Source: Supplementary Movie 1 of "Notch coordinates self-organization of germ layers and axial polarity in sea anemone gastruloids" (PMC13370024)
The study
The authors dissociate early gastrula embryos of the sea anemone Nematostella vectensis into single cells, let the cells reaggregate into "gastruloids", and study how germ layers and the body axis are re-formed and what signalling is involved.

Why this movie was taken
It is part of the basic description of how each germ layer behaves after reaggregation; this one concerns the ectoderm. According to the text, the aboral ectodermal half of mid-gastrulae from a β-catenin-sfGFP knock-in line was dissected, dissociated and reaggregated, then embedded in 2% low-melting agarose and imaged on a spinning disk microscope. No drug treatment is mentioned. The signal is GFP-tagged β-catenin, a protein found at cell-cell junctions. Single panel, greyscale, apparently inverted (dark = more signal). The printed clock runs from 06:00 to 24:10 hpa (hours post aggregation) over 110 frames, so about 10 min per frame if evenly spaced. Scale bar 100 µm. Whether frames are projections or single planes is not stated.

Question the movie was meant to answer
How does the distribution of β-catenin among the ectodermal cells change over time after reaggregation, if at all, and where?

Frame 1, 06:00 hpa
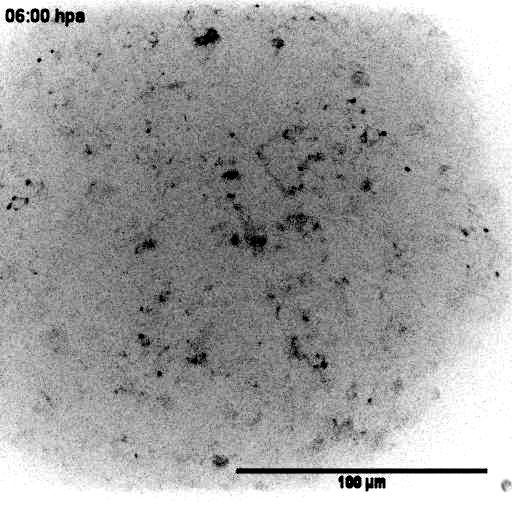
The system is a ball of aboral ectoderm cells, at least 200 µm across with one side beyond the field, taken from a *Nematostella* gastrula and rebuilt from single cells. In the intact embryo these cells form a one-layered epithelium in which β-catenin sits at the apical domain, where the adherens junctions lie (PMC6067901). From work in many animals, β-catenin links cadherin tails through α-catenin to actin, so its junctional pool outlines each cell; a separate pool enters nuclei under Wnt signalling. Dissociation breaks the contacts between cells and scrambles their arrangement. To become an epithelium again, the cells must re-adhere, re-establish apical–basal polarity and assemble a continuous junctional belt. The knock-in reporter asks when and where β-catenin is recruited during that process.

At 6 hpa the cells already hold together as a compact, rounded mass, yet they have not organised a continuous junctional network here. β-catenin is concentrated in scattered puncta, clumps mostly a few micrometres wide and short broken lines, a few of which trace part of a cell's outline. The densest clump, near the upper edge, is about 10 µm long. These probably are early or surviving contacts, although the densest clumps could be debris or internalised junction material. The diffuse signal between them may be cytoplasmic β-catenin or out-of-focus light, and no nuclear enrichment can be resolved.

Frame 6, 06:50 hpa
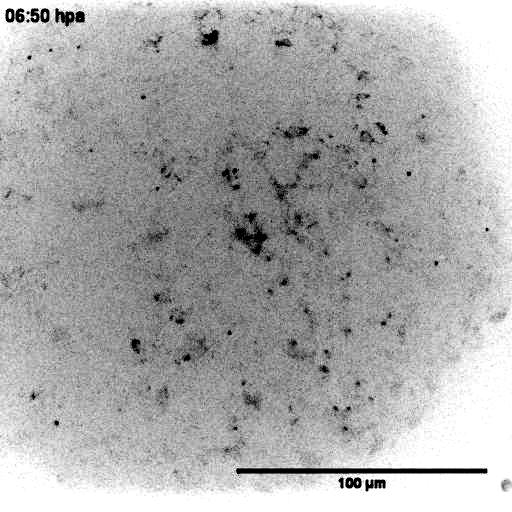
The ectoderm cells are remodelling local patches of β-catenin but have not yet joined them into an epithelial belt. Near the centre, two neighbouring foci and the short line beside them give way over about 50 min to one larger, irregular cluster roughly 15 µm across. Just beside it, part of a broken cell outline fades while a branched segment remains, so even the line-like contacts are still unstable. About 40% of the smallest puncta are gone 10 min later and about half after 20 min, whereas nearly all the larger clumps persist and shift only slightly.

This fits cells testing contacts, with cadherin–catenin clusters growing where adhesion holds and dispersing elsewhere; in other epithelia, actomyosin helps gather such spots into continuous junctions. Clusters moving in and out of focus could account for some of the turnover. The central cluster's changing shape makes inert debris less likely there, though internalised junction material remains possible. β-catenin shows no consistent bias toward the aggregate's surface and no resolvable nuclear enrichment.

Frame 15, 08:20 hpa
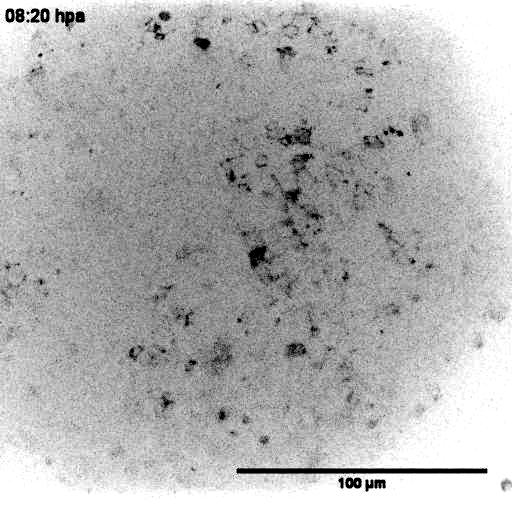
The ectoderm cells are gathering β-catenin into fewer, denser local assemblies, but have not linked them into a belt. The large central cluster shrinks from about 15 to 8 µm, mostly within the first hour, as it draws into an elongated and then compact mass. It also shifts by several micrometres, leaving weaker fragments alongside. Nearer the aggregate's lower edge, a faint arc becomes a diffuse patch and then, from about 07:40, a compact one, so condensation is not confined to one site.

Several assemblies now look like small broken rings or partial outlines 5–8 µm across, especially in the upper central region. These may be cell apices starting to acquire junctional borders, with actomyosin probably drawing adhesion clusters together; neither polarity nor tension is visible here. Internalisation or a change of focal plane could also make a cluster compact. Neighbouring regions remain sparse, so junction assembly, if this is it, is patchy and unsynchronised.

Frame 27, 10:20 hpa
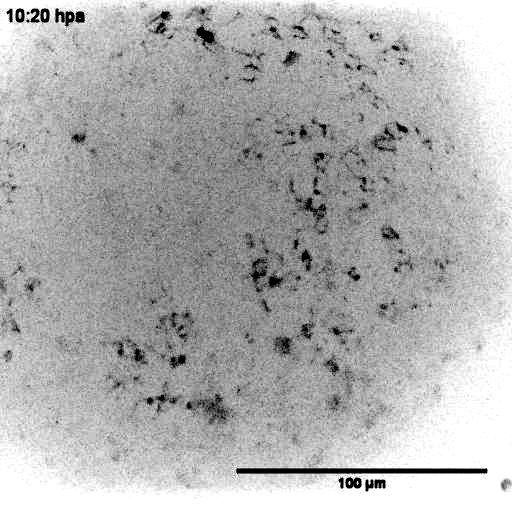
The ectoderm cells are starting to add junction-like β-catenin, first near the upper edge and in the lower-left patch, after about three hours in which its extent barely changed. From about 09:10 the area of such signal begins to rise. Over the whole interval it grows by more than half along the upper edge, as short paired segments and small outlines multiply, and nearly doubles in the lower-left patch, but hardly changes in the upper central region. Recruitment is therefore regional, probably where contacts have lasted long enough to mature.

The older foci redistribute instead, as expected if individual contacts are extending into borders. The dense central cluster did not stay condensed: by 08:40 it has a second limb, and by 09:00 it opens into an incomplete ring about 12–15 µm across, then a smaller ring of about 7 µm beside a dense focus at 10:20. Just above, scattered spots give way from 09:20 to a branched structure with two arms above a small ring about 5 µm wide. These rings could be borders around single apices or cells gathered around a shared apical site; no polarity marker decides. Opening into a ring argues against inert debris. Large areas remain sparse and no continuous belt exists.

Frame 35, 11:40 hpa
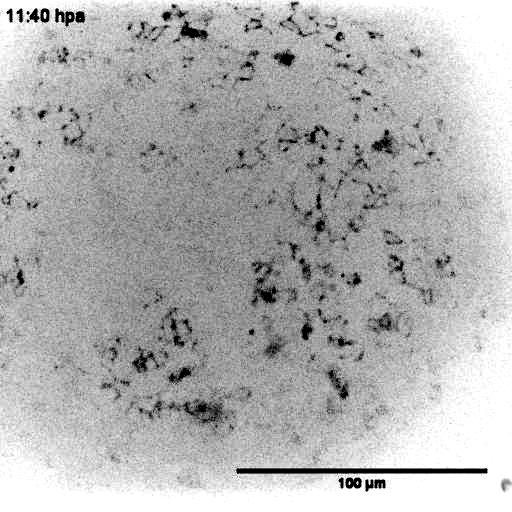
The ectoderm cells are recruiting β-catenin at more sites and linking foci into longer, partly cell-sized outlines, so junction assembly is spreading but still by local patches. Below and to the right of the centre, one compact focus becomes a thin line by about 10:50, then thickens into a bar about 12 µm long by 11:40. Extension followed by reinforcement is what a maturing cell–cell contact would show, although an apical border seen edge-on could look similar.

In the upper central region, the two arms persist and converge on a dense focus, while strings of spots beside them begin to enclose larger, open spaces, possibly cell outlines. A partial ring also grows around a formerly isolated focus in the sparse upper-left region, mostly after 11:00. Turnover continues: the central ring collapses into a dense cluster by 10:50, then becomes a ladder-like group, and a diffuse patch below it condenses near 11:10 before fading. The aggregate's centre-left stays nearly empty, so no continuous belt exists.

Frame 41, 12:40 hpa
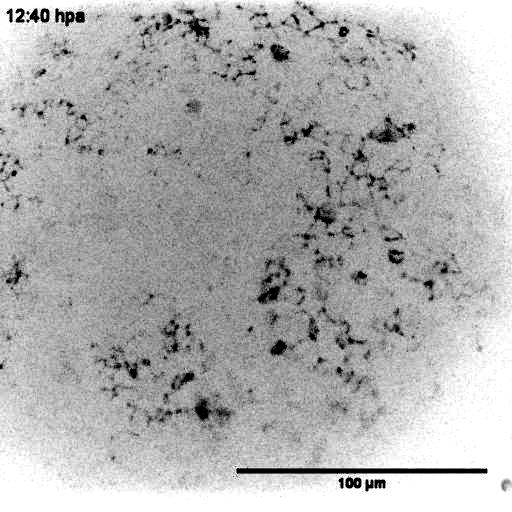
The ectoderm cells are drawing neighbouring contacts together into dense nodes and small rings, while other contacts break up. In the upper central region, the focus where the two arms meet enlarges to about 8 µm, mostly by 12:10. The left arm shortens as this happens, and the other thins only near 12:40. Material is probably being pulled along the borders into a shared vertex or small group of constricting apices, although fresh recruitment or a focal shift could contribute.

To the right, a ladder-like cluster closes into a ring about 6 µm wide by 12:30, the clearest candidate yet for a single apical border. The central group also opens into an elongated loop with a dense base. Near the upper edge, β-catenin lines connect into a zigzag with partly enclosed, cell-sized spaces.

The bar I read as a maturing contact shortens by 12:20 and then fragments, so its reinforcement was not lasting. The centre-left remains sparse, so the network is still regional.

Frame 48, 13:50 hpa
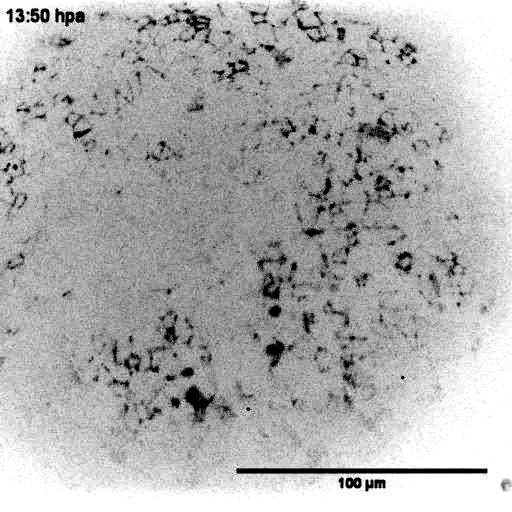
The ectoderm cells near the upper edge are joining contacts into the first compartments with shared sides, while elsewhere most links still break and re-form. From 12:50 part of the zigzag is a nearly complete four-sided outline about 11 µm long, and by 13:50 a second compartment shares its lower side. Farther along the same edge, the dense clump present since 6 hpa draws out: by 13:00 it is part of a connected chain about 35 µm long, and by 13:50 it has opened into small loops. Its β-catenin is probably being spread along new borders, which argues against inert debris, although a focal shift could also reveal loops.

In the upper central region, the dense node gives way to branching lines within 10 min, so any constriction or vertex gathering there was transient. In the central group, the dense base opens into a small ring by about 13:20, and a diffuse patch below condenses into a compact focus. Thin lines briefly join these sites around a cell-sized space near 13:00. The ring to the right persists at about 7 µm, perhaps an apical border. In the lower-left region, partial outlines multiply while one dense focus enlarges to about 9 µm, through recruitment, internalisation or a focal shift. The centre-left remains mostly sparse.

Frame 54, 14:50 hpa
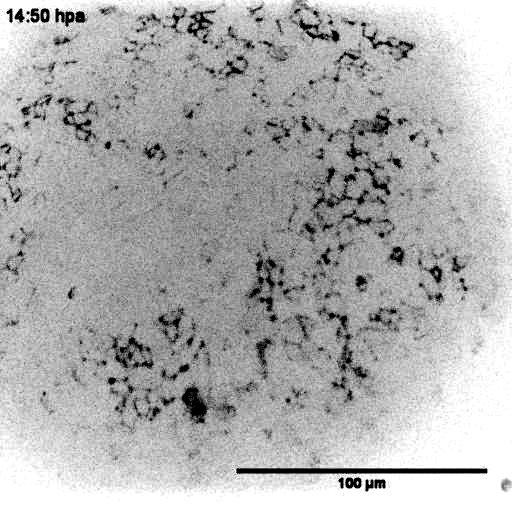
The ectoderm cells are joining single contacts into multicellular junctional networks at several sites, extending what began along the upper edge. In the upper central region, scattered β-catenin lines and foci link up between 14:20 and 14:30 into a mesh about 30 µm across. By 14:50 it encloses several adjoining spaces of about 6–10 µm, with dense spots where borders meet. Shared edges and vertices are what neighbouring apices would produce, though whether this surface is apical is not shown. Along the upper edge, segments fuse into a thick chain about 28 µm long beside the older compartments. Smaller meshes also form in the lower-left and upper-left patches, and a chain of foci below and right of centre becomes a nearly continuous line.

Meanwhile, the compact focus below the central group shrinks by 14:20, and the next one down draws out into a streak. Their β-catenin may be spreading into contacts, although dispersal or focal shift is possible. The right-hand ring persists but tightens to about 5 µm, perhaps by constriction. The centre-left remains sparse, so the patches have not merged into one sheet.

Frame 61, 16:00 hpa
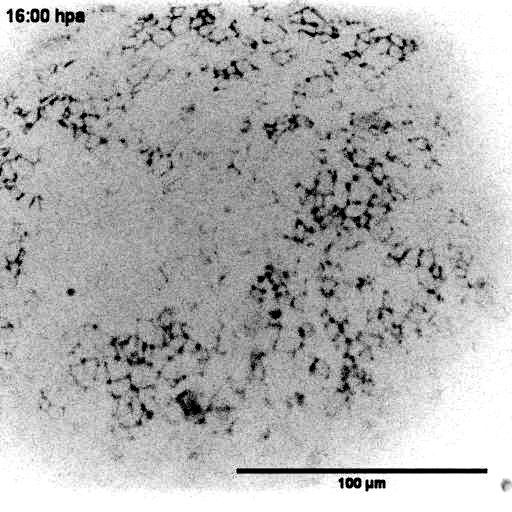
The ectoderm cells are now maintaining and enlarging their junctional networks, rather than only forming short-lived contacts. The upper central mesh survives the full 70 min while its borders rearrange. It also extends toward the centre, mainly from about 15:20, and by 16:00 β-catenin is concentrated in thick nodes around several cell-sized spaces. This persistence supports real shared contacts; the nodes may be vertices where adhesion complexes accumulate. The lower-left patch also gains connected outlines.

Elsewhere the borders remain plastic. The right-hand ring opens after 15:20 and its segments join a chain toward neighbouring foci, so it was not a stable apical border; the cell may have exchanged a closed contour for contacts with neighbours. The central ladder forms an elongated loop, then breaks into discrete foci by 16:00. Below it, an arc becomes a nearly closed outline about 10 µm wide by 15:40, and one of its sides thickens. By 16:00 that side stands out as a straight bar about 6 µm long while the rest of the outline fades, so one contact appears to gain or keep β-catenin as the others lose it; a change of focal plane could contribute. The centre-left remains sparse, so the networks are still regional.

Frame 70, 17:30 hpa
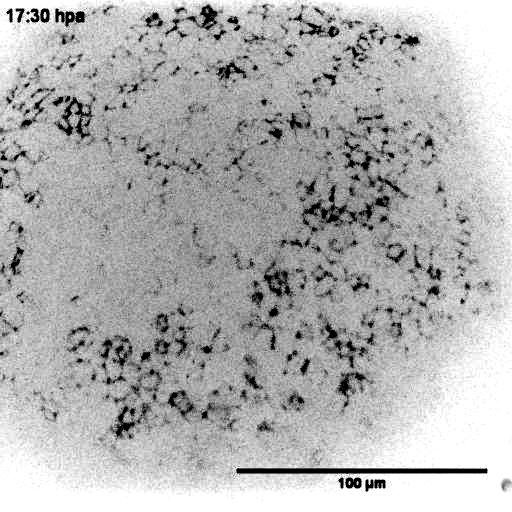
The ectoderm cells are bridging separate junctional patches while turning clumped β-catenin into closed, cell-sized borders. The central foci draw together by 16:20, and by 16:40 a thin line links them to the upper central mesh; it is still there, though broken, at 17:30. Along the upper border of the sparse centre-left, scattered foci line up by about 17:10 into a thin, broken chain, about 25–30 µm long at 17:30. Contacts are therefore assembling at the edge of the sparse region, and faint arcs also enter that region from 17:00.

The central cluster opens into a thick ring about 9 µm wide by 17:20. In the lower-left patch, the dense clump loosens from about 16:30 into a similar ring, and several rings of 5–9 µm stand out nearby by 17:30. Material stored in clumps is probably being spread around apical borders, although a focal shift could also reveal rings. The upper-left patch tightens into a mesh of small compartments, perhaps constricting apices. The upper central mesh persists, but its open spaces become less regular. Most of the centre-left still lacks a network; its junctions may be absent or lie at another depth.

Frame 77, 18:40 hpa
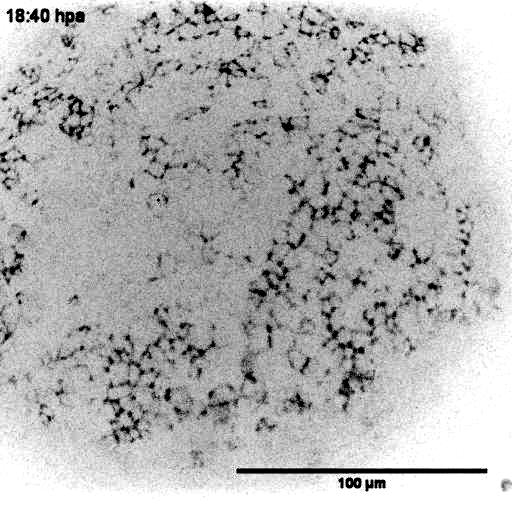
The ectoderm cells are converting separate ring-like outlines into shared borders, and their junctional patches are joining into larger networks. In the lower-left patch, the rings seen at 17:30 give way from about 18:00 to a mesh about 40 µm long. β-catenin marks common edges and dense spots where borders meet around compartments of roughly 5–8 µm. Those rings were therefore not lasting single-cell borders; they may be intermediates that neighbours merge into shared junctions.

The link between the upper central mesh and the central cluster strengthens: a thin, stepped line at 18:00 becomes a chain of dense foci by 18:40, as if adhesion complexes were reinforcing the bridge. Below and right of the centre, another chain extends toward the aggregate's edge. Remodelling continues, as the central ring breaks into a ladder and a 7 µm ring to its right collapses into a focus by about 18:00, perhaps through constriction or a focal shift. Faint outlines at the margins of the centre-left persist or grow, but its interior remains largely without a network.

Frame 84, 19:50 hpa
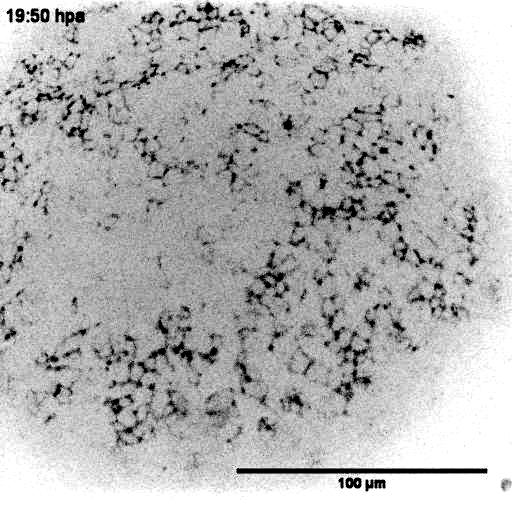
The ectoderm cells are consolidating their regional networks and tying neighbouring ones together, strengthening some shared borders while others thin. Along the lower margin of the upper central mesh, β-catenin already forms a chain of adjoining compartments about 35–40 µm long at 18:40; it persists throughout, and by 19:40 its central part has straightened into a dense, ladder-like row. Adjoining apices may be aligning along a common actomyosin-rich border; tension is not visible. In the upper left, the compact mesh loosens and from about 19:10 connects with a chain running toward the upper edge. Along the upper border of the centre-left gap, a thin chain of foci joins two separate groups at about 19:10 and is faint but still traceable at 19:40.

The bridge to the central cluster survives but is thin again from about 19:20, so its reinforcement at 18:40 was not lasting. Below that cluster, one cell keeps a contour about 10 µm wide with one heavily loaded side. That side is the bar that has stood there since about 15:40, so a single contact can be held for hours while the rest of the outline comes and goes. In the lower-left patch, several compartments widen as nodes thicken, perhaps through apical expansion or neighbour rearrangement. The centre-left interior still lacks a network.

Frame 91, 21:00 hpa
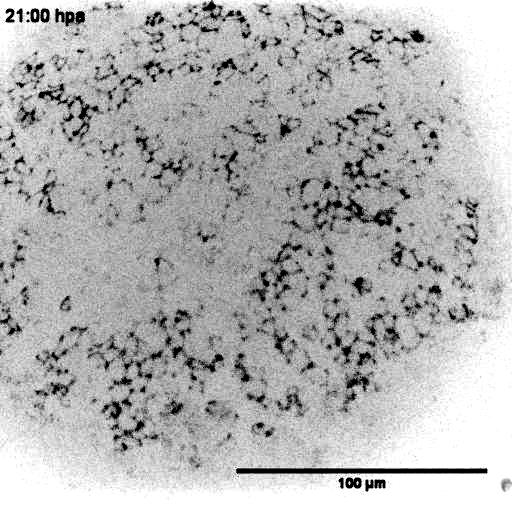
The ectoderm cells are opening dense clusters into wider networks, so β-catenin is now spread along more contacts. The central cluster stays compact until about 20:10, stretches toward the ladder-like row by 20:20, and by 20:50 has loosened into a mesh roughly 25 µm across, bounded above by an arc of foci. Its cells may be expanding their apices or exchanging neighbours, carrying junctional material apart; newly recruited complexes or a focal shift could also contribute.

Below and right of centre, the chain gains adjoining compartments of about 6–10 µm, clearest from 20:50, so local assembly has not stopped as consolidation proceeds. The ladder-like row holds until 20:50, then tilts and loosens within 10 min beside a larger curved outline, which argues against a fixed cable. The unequal contour below the central cluster also breaks up by 21:00.

In the centre-left, a small ring of about 5 µm persists from 20:40 and a partial contour recurs, hinting at isolated junction formation, but no network joins them yet.

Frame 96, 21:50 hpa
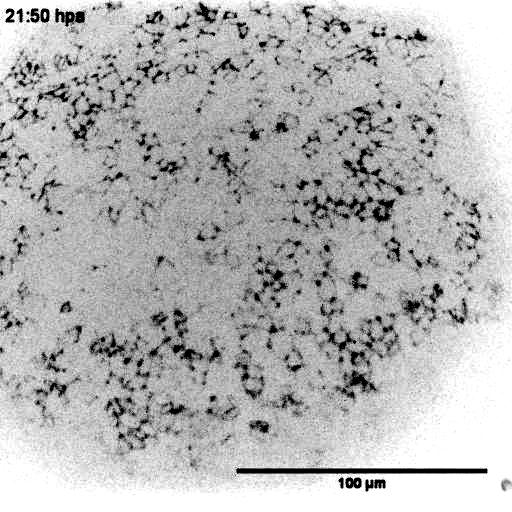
The ectoderm cells are restoring some shared borders while closing new cell-sized outlines, so the networks keep their general layout even as their contacts turn over. The ladder-like row re-forms within 10 min and then holds until 21:50 as about 35 µm of adjoining small compartments with dense nodes. Its loosening at 21:00 was therefore transient and, while not proving a cable, is weaker evidence against one than I suggested. Actomyosin tension could realign the borders; a brief focal shift could also explain the lapse.

In the central mesh, β-catenin gathers again into a dense node from about 21:40, so that opening was only partly maintained. Below it, foci and short segments become two outlines, one about 7 µm wide and one elongated, both clearest from 21:30 and still present at 21:50, probably as contacts join around single cells or apices.

In the centre-left, the 5 µm ring compacts, while a single focus nearer the centre opens into a contour about 8 µm wide from 21:20. These contacts remain isolated from a network.

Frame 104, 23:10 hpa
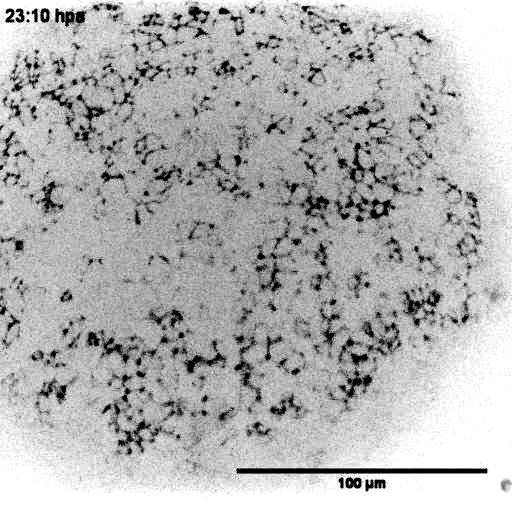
The ectoderm cells are bridging junctional patches again along the upper border of the centre-left gap. The two groups of β-catenin foci there, loosely linked around 19:10 and again at 20:50, had condensed into separate clusters from about 21:20. They stay distinct until about 22:40, then form a broken chain roughly 35 µm long by 23:00 that remains at 23:10. Cells between them have probably rebuilt contacts, now with heavier foci than in the earlier thin link, although tissue moving into focus could look similar.

Existing contacts mature unevenly. In the lower-left patch, foci join by 22:20 into a thick bar about 15 µm long that persists, consistent with reinforcement of one or more shared borders. The central node loosens, regathers by 22:40, then becomes a ladder of small compartments by 23:00, perhaps as junctional material spreads along neighbouring apices. Below it, the elongated outline breaks up by 22:30, whereas the rounder one survives with an incomplete border.

The ladder-like row endures but has a gap at 23:10. The centre-left interior keeps only isolated contours, so no continuous epithelial belt is visible.

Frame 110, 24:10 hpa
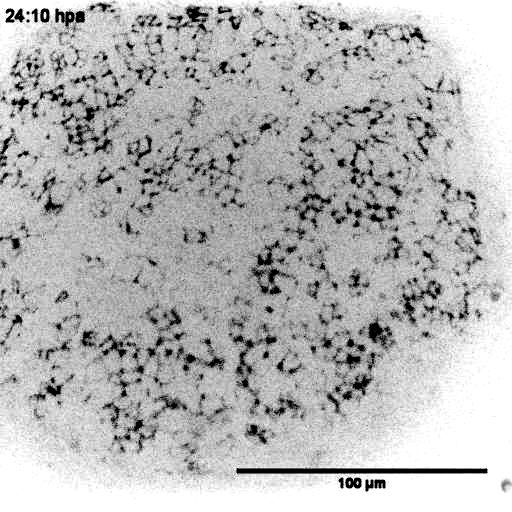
The ectoderm cells are widening their networks and sharing junctional β-catenin among more borders, though the ectoderm is still not one continuous sheet here. Along the upper border of the centre-left gap, the chain bridging two patches broadens from about 23:40 into an open mesh, supporting real contact assembly there. In the upper left, cell-sized compartments multiply and connect. The ladder-like row holds until about 23:50, then loosens into a wider mesh, perhaps as apices expand or cells exchange neighbours.

Turnover continues: the thick lower-left bar thins and breaks into foci, so its reinforcement was temporary, while a dense focus about 9 µm wide appears near the lower-right edge only in the last frame, so it could be a brief event. In the centre-left, one four-sided contour persists, still isolated.

Since 6 hpa, β-catenin has moved from scattered clumps toward shared, cell-sized borders with dense vertices, and junction-like signal now covers about four times the area it did, consistent with patchy re-epithelialisation. Nuclear enrichment remains unresolved, and the sparse region's junctions may lie at another depth.

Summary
The ectoderm cells rebuild shared junctions patch by patch after dissociation. β-catenin links cadherins to actin through α-catenin, so its junctional pool reports where neighbours are adhering. At 6 hpa the cells already form a compact mass, but β-catenin sits in scattered puncta, clumps and short broken lines. For about three hours these only rearrange. From about 09:10 the area of junction-like signal climbs steadily, reaching about four times its starting value by 24:10. The gain starts near the upper edge and in the lower-left patch. By 13:00–13:50 the upper edge has the first adjoining compartments, and a dense clump present since 6 hpa has opened into loops. Around 14:20–14:50 a larger mesh forms in the upper central region and persists while its borders rearrange. Later the fastest gains are elsewhere: the upper left, the right edge and the upper border of the centre-left gap, where a link forms, lapses and returns. By 24:10 networks with cell-sized compartments and dense nodes occupy much of the view, but the gap's interior still holds only isolated contours. This fits progressive, unsynchronised re-epithelialisation, probably driven by cadherin clustering and actomyosin, though neither was imaged.

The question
Β-catenin changes from sparse, separate clumps into connected, cell-sized outlines with dense nodes. Compare 06:00 (scattered foci), 11:40 (local outlines), 16:00 (meshes), 19:50 (linked patches) and 24:10 (the widest networks). The gain begins along the upper edge and in the lower-left patch; the upper central region already had many foci, which organise into a mesh and then level off after about 14:50; the centre-left lags and is narrowed from its upper border. The movie answers the question partly: the gain in junction-like signal is clear, but its position within cells is not. In intact *Nematostella* ectoderm β-catenin is apical (PMC6067901), so the outlines are probably apical junctions seen face-on, but no polarity marker or depth information confirms this. Nuclear β-catenin cannot be assessed, so the movie says little about Wnt signalling.

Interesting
First, the networks outlast most of their parts, and contacts become steadier. Clumps open into rings, rings merge or collapse, and bars fragment while regional meshes remain. About half of the smallest foci are gone within 20 min at 6–7 hpa, but only about a fifth at 21–22 hpa, partly because a denser field makes chance matches commoner. Some contacts do last: one 6 µm bar stays for about five hours while the rest of its outline comes and goes. I am fairly confident of the turnover, less so of its cause. Membrane-labelled cell tracking in z-stacks, with FRAP, would separate exchange from focal shifts.

Second, assembly is regional, and chains of foci border a large sparse area even at 24:10. Early patches could seed junctions in neighbouring cells, or the gap could lie at another depth. The pattern is clear; seeding is a guess. Volumetric imaging with an apical marker, and mosaics of cadherin-depleted cells, would test it.

Third, the diffuse signal weakens, but not in step with junction assembly. More than half of its loss comes before about 09:00, while junction-like signal is still flat; it then declines slowly as junctions accumulate. The early loss is therefore unlikely to be β-catenin moving into visible junctions, and degradation, bleaching or display scaling could explain it. Recruitment could contribute to the slower decline, with low confidence. Bleaching controls and photoconvertible β-catenin would help.

